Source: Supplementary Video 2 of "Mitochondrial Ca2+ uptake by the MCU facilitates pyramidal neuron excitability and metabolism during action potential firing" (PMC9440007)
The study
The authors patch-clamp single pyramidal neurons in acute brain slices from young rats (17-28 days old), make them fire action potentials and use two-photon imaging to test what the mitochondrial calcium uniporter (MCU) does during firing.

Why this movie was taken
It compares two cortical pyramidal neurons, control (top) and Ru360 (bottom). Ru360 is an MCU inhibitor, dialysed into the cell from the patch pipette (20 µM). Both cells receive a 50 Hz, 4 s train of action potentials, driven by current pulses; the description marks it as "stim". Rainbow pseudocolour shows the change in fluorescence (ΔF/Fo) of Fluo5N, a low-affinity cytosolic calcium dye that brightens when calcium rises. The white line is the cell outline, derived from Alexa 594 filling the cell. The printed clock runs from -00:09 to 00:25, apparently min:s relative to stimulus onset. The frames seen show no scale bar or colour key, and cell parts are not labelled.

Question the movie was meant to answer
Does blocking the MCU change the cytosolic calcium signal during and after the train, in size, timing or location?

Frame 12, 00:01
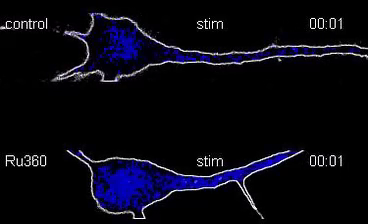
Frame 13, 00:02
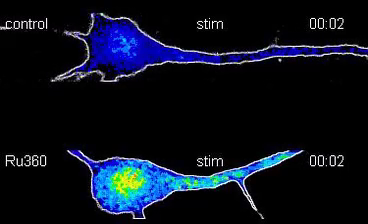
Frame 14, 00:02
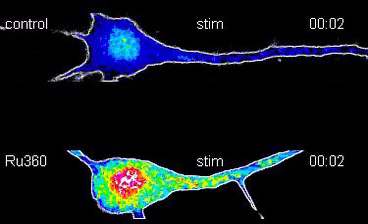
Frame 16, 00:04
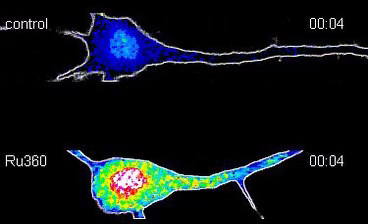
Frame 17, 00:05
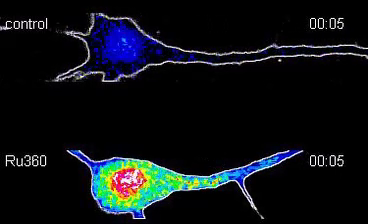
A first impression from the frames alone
Dendritic calcium stops rising or falls before the train ends, apparently in the Ru360 dendrite too. Frames: the control dendrite is most filled at frame 14 and slightly weaker at frame 15, with the stimulus still marked on, while its centre still rises. In the Ru360 cell, the dendrite beyond the branch is already close to its maximum at frame 13, about as bright as somatic cytoplasm. It gains little by frame 14 and looks flat or lower at frame 15, while the soma and proximal dendrite keep climbing. Inference: if the distal dendrite turns over mid-train with the MCU blocked, the turnover cannot be credited to mitochondrial uptake alone. Use-dependent failure of spike back-propagation or calcium-channel inactivation would give a soma-dendrite split in both cells. The notes discuss this only for the control and lean towards removal overtaking entry.

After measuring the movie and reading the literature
Dendrite calcium levels off before the soma
In one untreated and one uniporter-blocked neuron, calcium in the main dendrite neared its ceiling earlier in a 4-second spike train than calcium in the cell body, but only the untreated dendrite measurably dropped while the stimulus was still marked.

The cause cannot be tested here: there is no dendritic voltage, no faster dendritic trace, and one cell per condition. What can be tested is the timing of the signal.

Early levelling of apical dendritic calcium is present in 2 of 2 cells. In the Ru360 cell the dendrite beyond the branch has 79% of its frame-15 level by frame 13, against 41% in somatic cytoplasm of the same image rows (difference 0.38, interval 0.30-0.47). The profile is graded along the dendrite.

A fall before the marked end is present in 1 of 2 cells. The control dendrite drops to 0.76 (0.71-0.82) from frame 14 to 15 while its somatic cytoplasm is flat. Only the nucleus still brightens. The Ru360 dendrite does not fall: 1.03 (0.95-1.10). Its difference from its own soma at that step, -0.06 (-0.15 to 0.02), is not resolved. A small basal dendrite in the same cell rose late, so I claim nothing about dendrites in general.

The reader's logic is partly sound. Early levelling with the MCU largely blocked means uptake through it is unlikely to be the only cause. It does not follow that spikes fail. Thin processes fill and empty faster, and faster dendritic decay is visible. Constant entry and removal could level off but not fall, so the control fall needs weaker entry, stronger removal or a timing error. Its absence in Ru360 keeps mitochondrial uptake alive as its cause, though the cells differ in load and shape.

Timing is a real doubt. Five frames of about 0.86 s are labelled for a 4 s train, and the first shows no response. If the slow scan axis ran along columns, sampling delay alone would give about half of the control fall, though it would not reproduce the Ru360 pattern.

Other data lean against a general fall. Supplementary Video 1 still rises from 3.0 to 4.5 s in every segment, and Fig 2d shows GCaMP6f levelling in both soma and dendrite without falling; both use a high-affinity sensor.

The paper traces Fluo5N in somata only, and Fig 6b omits 3-4 s. In peer review the authors say they expect spikes to weaken with time and distance in this train. Dendrites leading somata and spike attenuation are known. What is left is one Ru360 cell: a modest case of known behaviour.

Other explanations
1. Back-propagation failure or calcium-channel inactivation as the sole main cause: about 20%. For: known, and expected by the authors for this train. Against: no fall in Ru360, no fall in Video 1; no voltage recorded in the dendrite.

2. MCU uptake switching on mid-train pulls control dendritic calcium down: about 30% for the control fall. For: control dendrite falls relative to the Ru360 dendrite at matched columns (15/14 difference -0.27 [-0.37 to -0.16]); dendritic mitochondrial signal climbs mainly after 1.5 s and in Fig 1d dendritic mitochondria load at least as early as somatic. Against: different cells, loads and geometry. It cannot by itself explain early levelling in Ru360 unless the block is incomplete; Fig 1f shows a small residual signal at 20 µM.

3. Timing artefact: about 30% for the control fall. For: five stim frames of about 0.86 s exceed the 4 s train, frame 11 is labelled but silent, and control dendrite clears very fast. If columns, not rows, were the slow scan axis, the offset alone would predict control 15/14 of 0.88 and 13/15 of 1.03 (observed 0.76 and 1.14), so about half of the fall; this counts against my in-train reading. Against: with row scanning soma and dendrite were compared in the same rows; the column offset does not reproduce Ru360 (predicted 13/15 0.61, 16/15 0.95; observed 0.79, 0.69); best-fit pure shifts also miss the fast decay. Fig 6b timing places frame 15 inside the train. Scan axis is not stated in Methods.

4. Colour-scale artefact: under 10% (gamma and RGB checks).

5. Focus or drift: under 10% (stable outline).

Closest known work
Nearest: PMC9795003 (passages read), cultured hippocampal neurons: calcium develops faster in dendrites, somatic responses are larger and slower, nucleus is delayed. Same compartment order; no Ru360 and no in-train fall in the passages read.

PMC13050696 (passages read), review: back-propagating spikes shrink within a train through Na+ channel inactivation, citing Callaway & Ross 1995, Spruston 1995, Colbert 1997. Same proposed mechanism; no MCU block.

PMC8906805 (passages read): mitochondrial and cytosolic calcium in soma and apical dendrite, 50 Hz trains up to 50 spikes; shorter trains.

PMC5504123 (passages read): surface-to-volume argument in thin basal dendrites; short trains.

PMC1950097 (search abstract only): nucleus follows somatic calcium. PMC6573147 (Colbert 1997): not in the open collection.

Left as new: only that the early dendritic levelling is also visible in one Ru360 cell.

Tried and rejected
First Ru360 ROIs contained outline pixels; replaced. Control 200-240 ROI contained 'stim' text; redone. Row timing as cause of the Ru360 split: rejected by same-row comparison. Column-scan timing: rejected for Ru360, but could give about half of the control fall. Colour-scale nonlinearity: rejected for the ordering. Ru360 soma-dendrite difference at frames 14-15: tested and not resolved. Constant-entry model: not decisive for Ru360; the control-dendrite tau (3.3 s) is a floor artefact and was not used. Ru360 basal dendrite (31 px) rose late, frame 13/15 0.36-0.42: against a rule for all dendrites, so the claim is limited to the apical dendrite.

